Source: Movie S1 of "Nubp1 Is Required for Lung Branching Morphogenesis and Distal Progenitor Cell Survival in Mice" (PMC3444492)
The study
The authors study the mouse gene Nubp1, found in a mutagenesis screen for genes involved in lung development. Alongside work on mouse embryos, they use siRNA knock-down in a human lung epithelial cell line (A549) to ask what the protein does inside cells.

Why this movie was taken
It is the control for the live imaging of centrosomes in Nubp1 knock-down cells. A549 cells stably expressing GFP-Centrin (green, marks centrioles/centrosomes) were transiently transfected with 50 nM non-silencing control siRNA for 3 days. Single panel, green channel only, confocal time-lapse with a 40x/1.2 water objective at 37°C and 5% CO2. One image every 2 min; 51 frames, so about 100 min if each frame is one time point. It plays at 7 frames per second. No clock or scale bar is visible in the first and last frames, and no scale is given. The file was matched to the caption by file order and the supplied caption.

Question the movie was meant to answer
How do GFP-Centrin-labelled structures behave over time, in number and position, in cells given control siRNA?

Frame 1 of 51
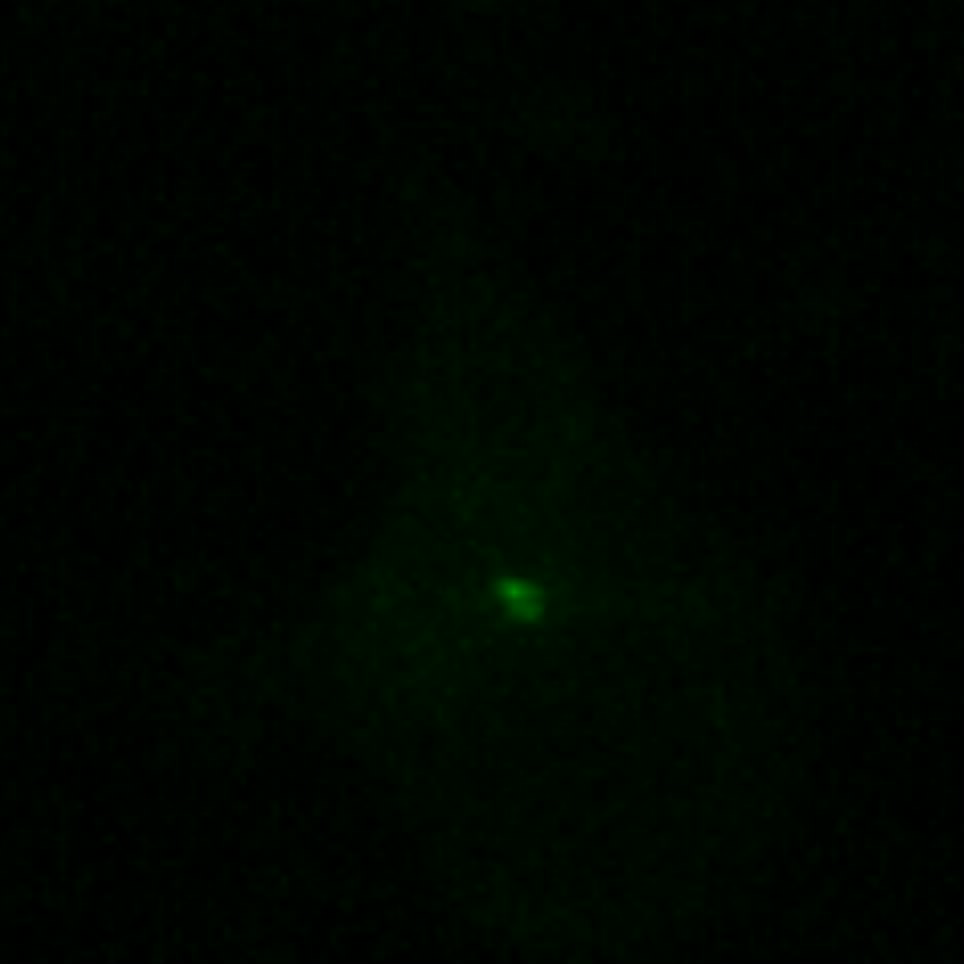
The centrosome of this A549 lung epithelial cell is the main organiser of its microtubules, built around a pair of centrioles embedded in pericentriolar material. Centrin, a small calcium-binding protein, concentrates inside the distal part of each centriole, so GFP-Centrin marks the centrioles themselves, while a soluble pool fills the cytoplasm. In cycling human cells generally, each centriole templates one daughter per cycle, beginning around the G1/S transition; the two resulting centrosomes stay linked until late G2, then separate to form the spindle poles. This limit keeps mitosis bipolar. The control siRNA should leave the process intact, giving the baseline for centrosome number and position against which Nubp1 loss can be judged.

At the start, the cell holds its centrioles together in a single focus, with a brighter part and a dimmer lobe touching it. That fits two centrioles, or two duplicated pairs, lying close together; a mother and its attached daughter would merge at this resolution, so the count is uncertain. The faint haze of soluble GFP-Centrin outlines a pear-shaped cell. Its broad end holds a round, slightly dimmer zone, probably the nucleus, and its other end narrows to a long, pointed extension. The centrosome sits at the edge of that zone facing the extension, so the cell looks polarised and in interphase, though without a DNA marker both remain guesses. No second, separated focus is visible in this optical plane.

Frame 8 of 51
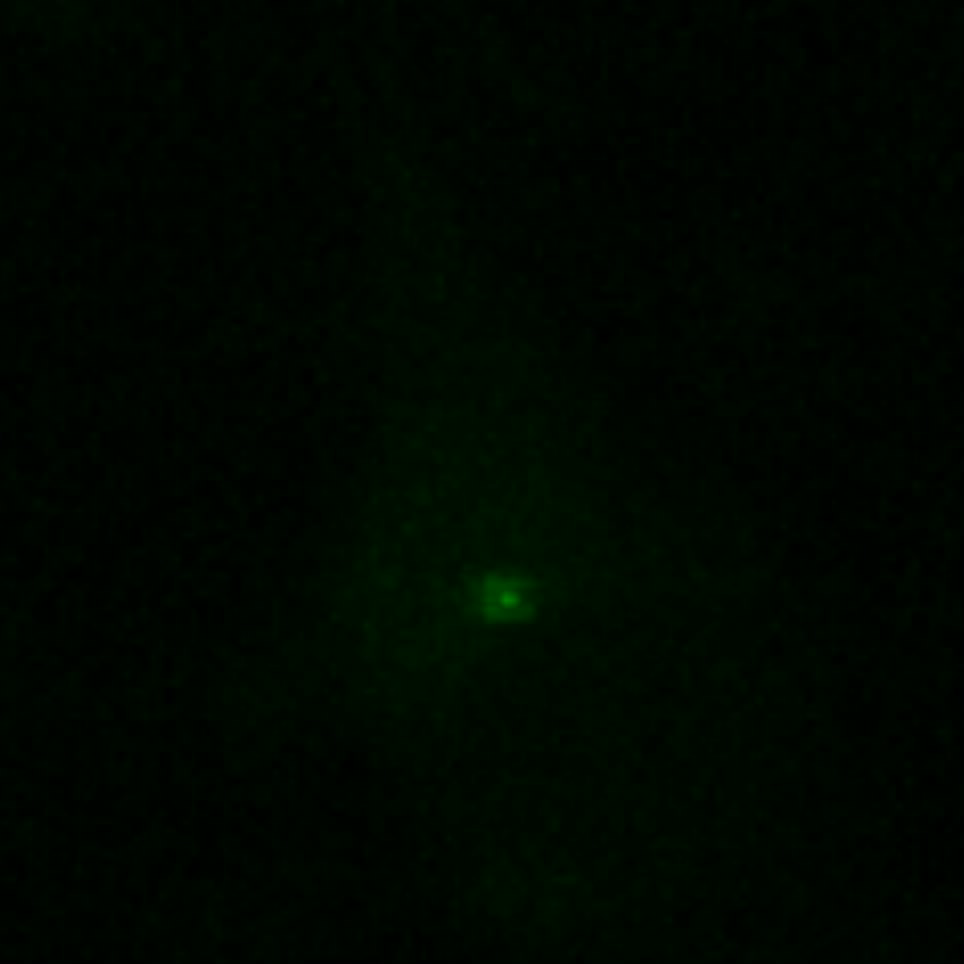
Over about 14 minutes the cell keeps its centrioles together near the same place, at the side of the probable nucleus that faces the pointed extension, with no second focus moving away; this movie shows no centrosome separation so far. In other human cells, a centrosome is held in position by microtubules pushing and dynein pulling on them. The two parent centrioles are tethered by a linker that includes C-Nap1 and rootletin, and similar forces would account for the stability here. The tip of the extension seems to reach somewhat farther while the centrosome stays put, but the haze also brightens, so this is uncertain.

Within the focus, the GFP-Centrin signal spreads from the slanted, two-part shape to a broad one and its peak falls by nearly half over 10 minutes, then sharpens to a small bright point within the next 2. The centrioles are probably drifting out of the focal plane and back, or tilting so that they overlap along the line of sight. This is not evidence that a centriole has been lost or gained, because the blocky compression also distorts detail this small. The cell shows no sign of mitotic rounding.

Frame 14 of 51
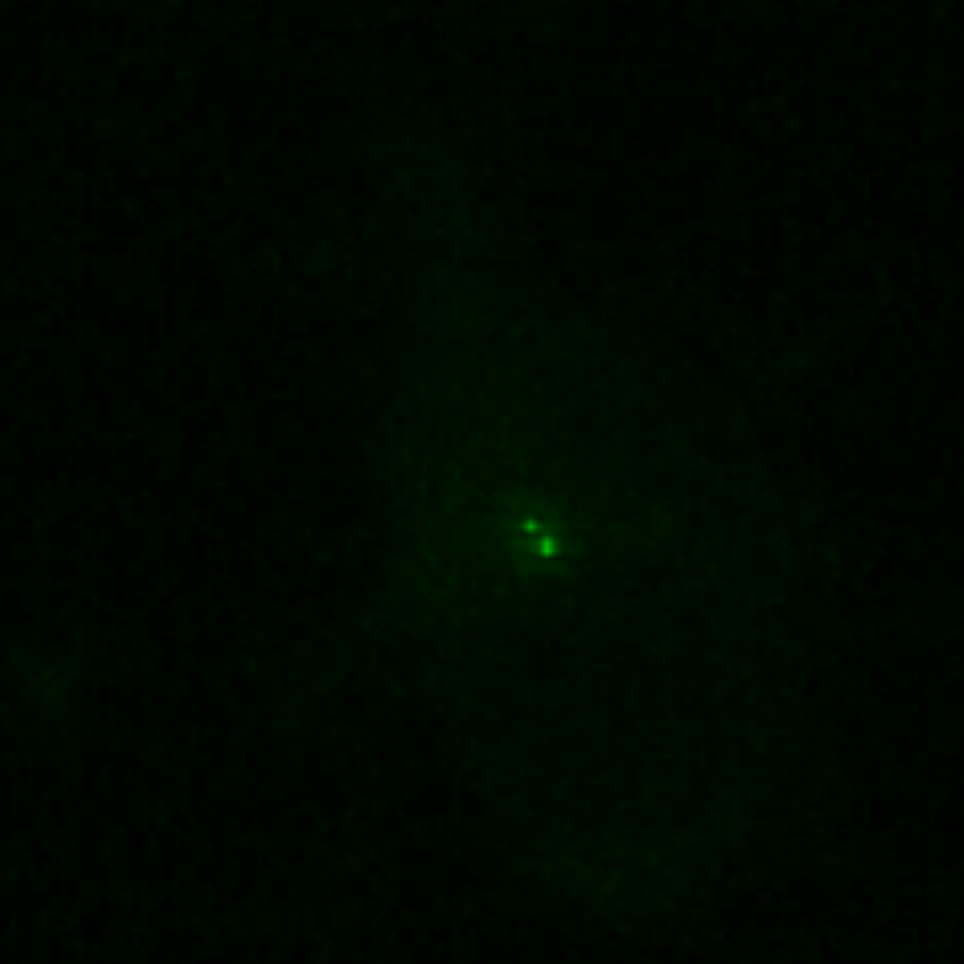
The cell's centrosome now resolves into two GFP-Centrin foci that travel and turn together. They appear side by side within one interval of the single point seen earlier, too fast for a new centriole to have been built, which supports overlap or defocus as the explanation for that point. Each focus could be one centriole, or a mother and daughter too close to resolve, so two foci do not settle whether the cell has duplicated its centrioles.

The pair keeps its orientation for several minutes, then swings to a steep diagonal between two successive images while moving toward the base of the pointed extension. The cell body, with its probable nucleus, shifts sideways by about as much as the foci but forward only about half as far. So part of the travel is movement of the whole cell, or some stage drift, and the rest is the centrosome moving forward inside it, probably pulled or pushed by microtubule forces. The gap looks clearer at the end, but it is only slightly wider than before and could reflect a change in tilt. The foci remain close, as expected of linked centrioles, with no sign of spindle-pole separation.

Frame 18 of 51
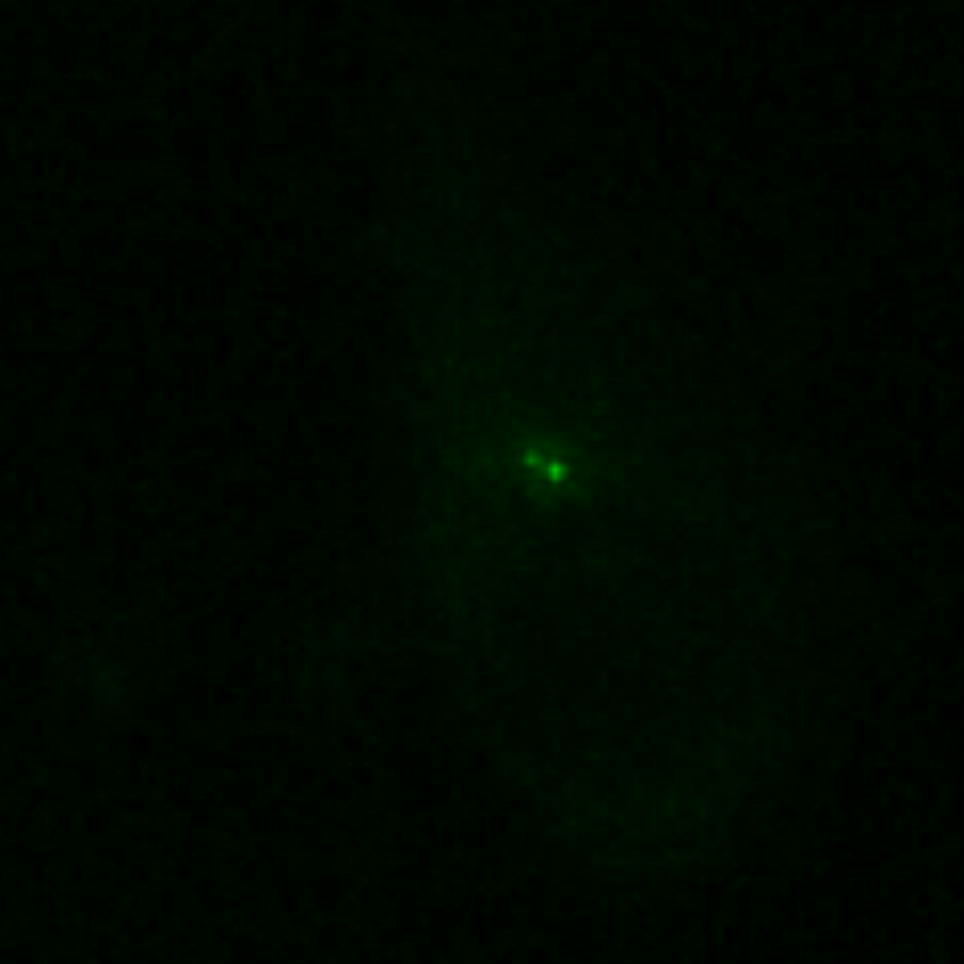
The cell moves its linked pair of centrioles, or centriole pairs, forward inside itself. Over about 8 minutes the GFP-Centrin foci advance steadily toward the pointed extension, about twice as far as the probable nucleus and the rear margin behind it, which move the same way. A small separate patch beside the cell moves sideways instead, so simple stage drift does not explain this. The centrosome is therefore gaining on the nucleus as well as riding with a migrating cell. In other slow-moving cells the microtubule-organising centre often lies in front of the nucleus [PMC9179490], and pulling by microtubule motors from the front is a likely, untested cause here.

The pair turns to a shallower angle mostly in the first interval, then holds it. The spacing narrows and recovers to about its earlier value, so the clearer gap seen before was probably tilt. The dimmer focus also blurs briefly, as if leaving focus. There are still two foci, with no sustained separation.

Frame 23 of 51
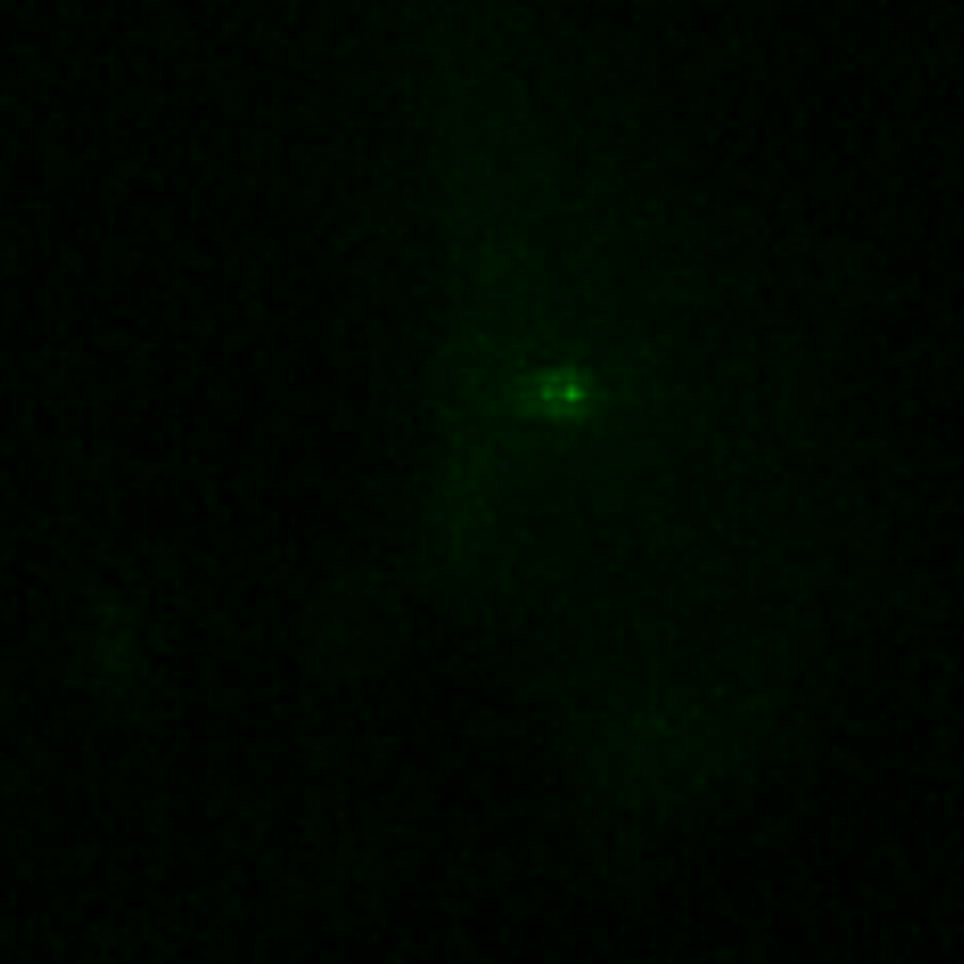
The centrosome stays a linked pair over these 10 minutes, and most of its travel is now shared with the body of the cell. The foci shift only slightly at first, then move faster over the last three intervals; the probable nucleus and the rear margin of the cell advance nearly as far in the same direction, while the pointed front extends to the edge of the field. The small patch beside the cell moves the same broad way but less than half as far, so drift alone does not account for the motion. Cell migration fits best, with the centrosome keeping its place just ahead of the nucleus, so I would not read this stretch as much active transport within the cell.

The pair also rotates. Its slant flattens mainly within one 2-minute interval, then only wavers, probably as microtubule forces turn the linked centrioles or their tilt changes. Spacing fluctuates without a net increase. The halo becomes more distinct as the foci dim, perhaps from defocus and compression, though GFP-Centrin in nearby satellites is possible. The control cell shows neither an additional distinct focus nor centrosome separation.

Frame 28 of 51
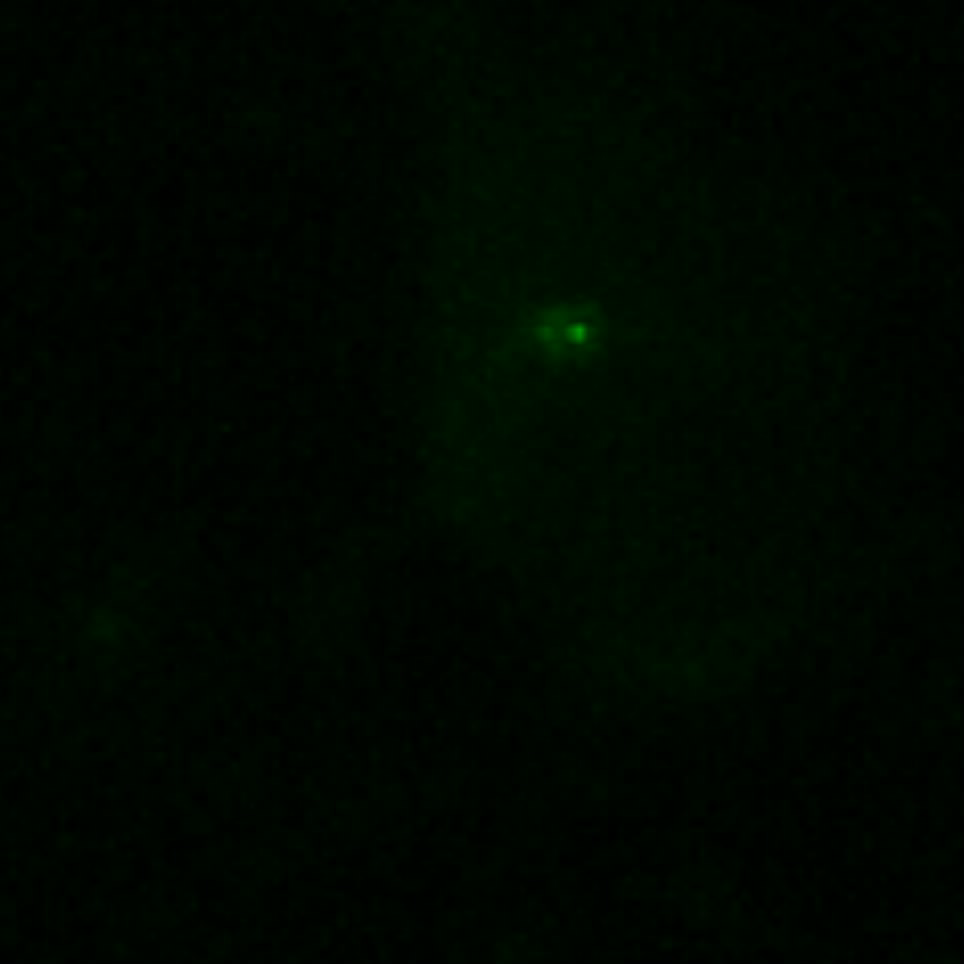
The control cell pulls in its rear while still keeping its centrioles as one linked pair. Over these 10 minutes the rear margin, which had drawn out into a short tail behind the probable nucleus, advances about twice as far as the GFP-Centrin foci. It ends rounded, with a notch between it and the process at the cell's side. That fits detachment and contraction of the rear in a migrating cell, closing the distance the centrosome had opened up. The body and the foci move forward by similar amounts, the foci fastest in the second interval, while the small patch beside the cell moves far less, so uniform stage drift cannot explain most of this.

Within the pair, the dimmer focus blurs into its surround in one image and is back by the next, probably a brief tilt or loss of focus. The final gap is somewhat wider, too little to call separation. One focus stays brighter; in other GFP-Centrin cells the older centriole is often the brighter one, but focus could do the same here. No additional centriole focus can be resolved.

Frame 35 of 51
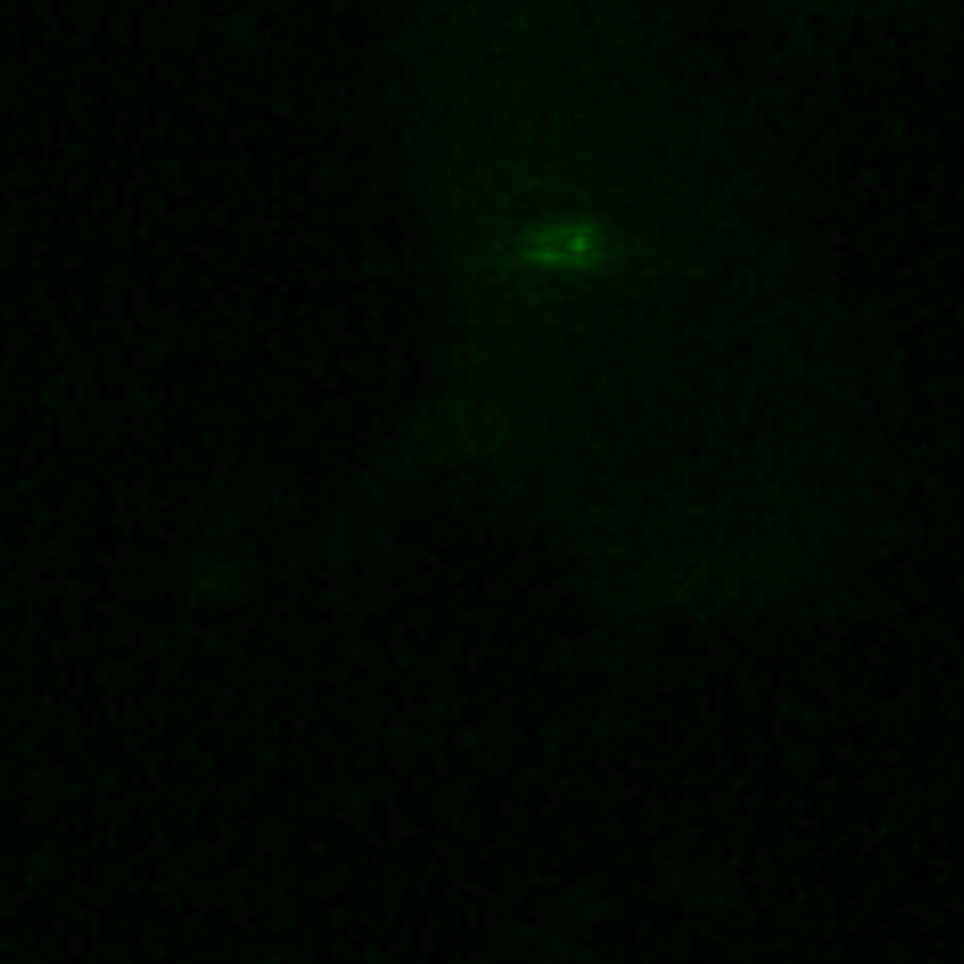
The cell keeps its centrosome just ahead of the probable nucleus as its body moves, though over these 14 minutes the centrosome travels unevenly. It creeps and then pauses for the first 6 minutes, advances over the next 4, makes its largest step in the following 2-minute interval, and slows again. By the end, the rear margin has advanced almost as far in the same direction, and the probable nucleus somewhat less. The small patch beside the cell takes a different, more sideways path, which again argues against simple stage drift. The largest step may include dynein pulling the centrosome ahead of the cell body, but the haze is too weak to test this.

The second centriole focus is no longer distinct: the bright focus dims and the rest spreads into a surround that reaches farther to one side than the dimmer focus did before. Tilt or defocus, made worse by compression, is more likely than centriole loss, and the late streak is not a reliable new structure. The stretched surround could mean the hidden focus lies a little farther away, but it is too diffuse to measure. No separate focus moves away, so separation is still not seen.

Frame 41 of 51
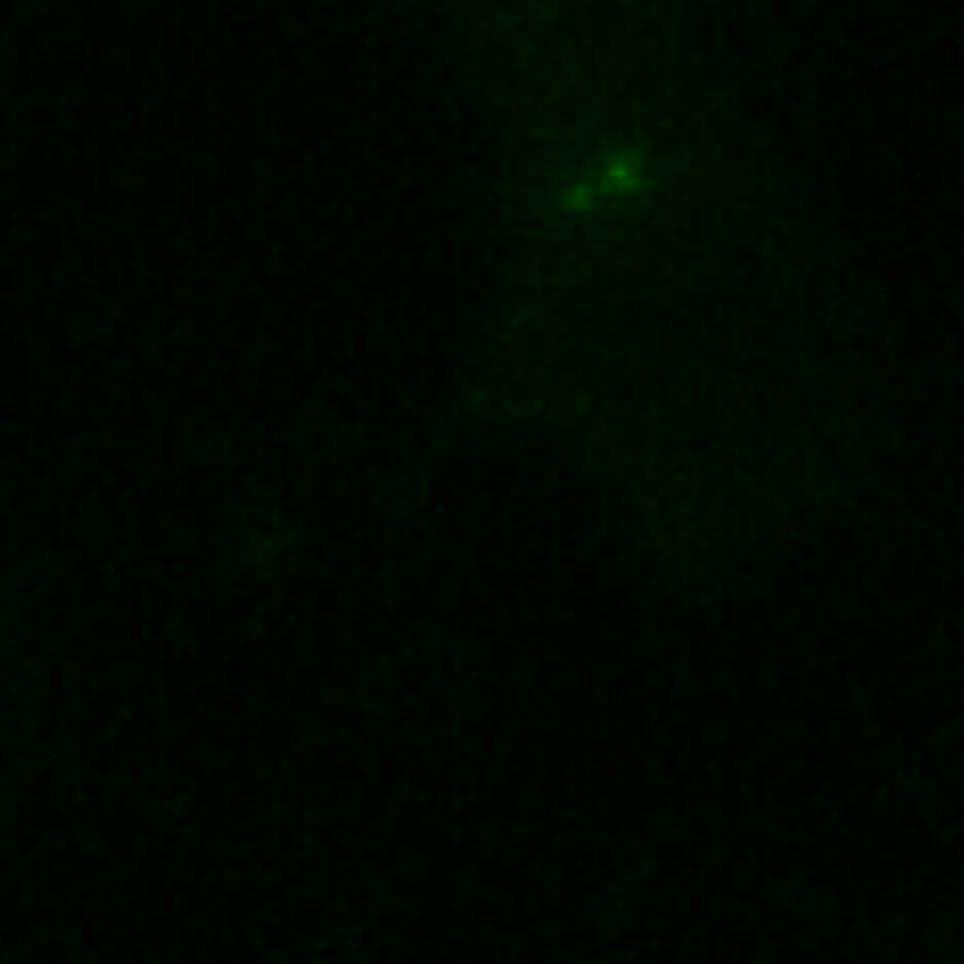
The control cell has kept both centrioles, or centriole pairs, but they reappear farther apart: the second GFP-Centrin focus, lost from view earlier, begins to emerge from the surround after about 4 minutes and is clear from 6 minutes on. It returns beside the brighter one and within a few minutes, so tilt or defocus explains its disappearance better than loss and rebuilding, which in other human cells takes hours. The gap is now nearly half as wide again as when both foci were last distinct; it widens further and then narrows slightly. The pair holds a similar slant and moves as a unit, so it still looks linked, either with some slack in the tether or lying flatter in the focal plane.

The centrosome keeps travelling toward the same side, fastest early in the interval and then more steadily. The nucleus-like zone and rear margin follow in the same direction but fall somewhat short, which fits a migrating cell whose centrosome gains a little on its nucleus, perhaps pulled by dynein. The brighter focus has an irregular halo, possibly unresolved daughter centriole or satellites, but compression prevents a count. No extra separate focus appears.

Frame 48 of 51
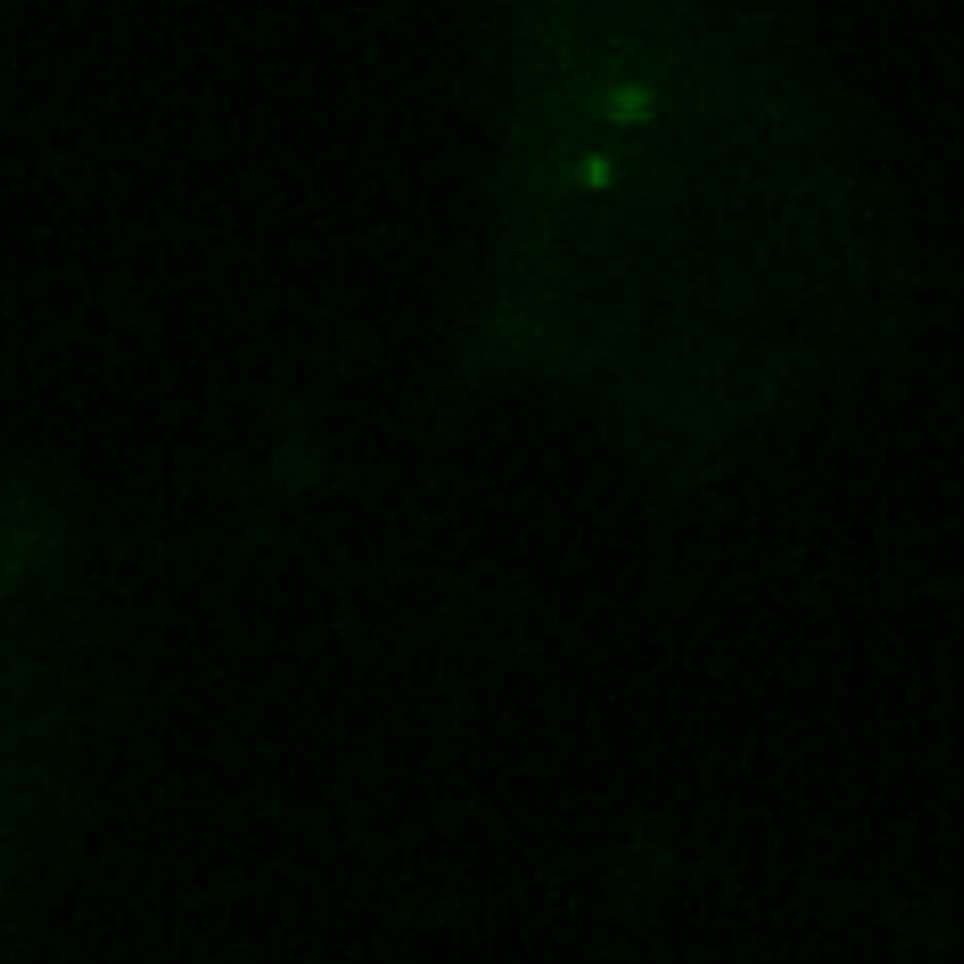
The control cell's two centrioles, or centriole pairs, move clearly farther apart, adding to a gap that had already been growing. For the first 4 minutes it widens only a little; over the next 4 the leading focus advances, mostly in one 2-minute jump, while the trailing one barely moves, and the axis steepens. The gap then narrows slightly but stays about one and a half times its starting width.

The cell body, with its probable nucleus, keeps moving forward throughout. Measured against it, the leading focus jumps ahead and is then caught up, whereas the trailing focus falls back along the side of the nucleus. The linker has probably loosened or stretched, with the two centrioles now moved unequally, perhaps one of them anchored or held back. Live GFP-Centrin imaging in other human cells shows linked interphase centrioles splitting and rejoining, often repeatedly [PMC5918241], while Nek2-driven linker release separates centrosomes in late G2; this movie cannot tell these apart. A tilted pair swinging into the focal plane could contribute. Without rounding, this is not evidence of mitosis.

The trailing focus brightens as the leading one dims and blurs, which suggests that focus, rather than centriole age, sets their relative brightness here. No third focus appears.

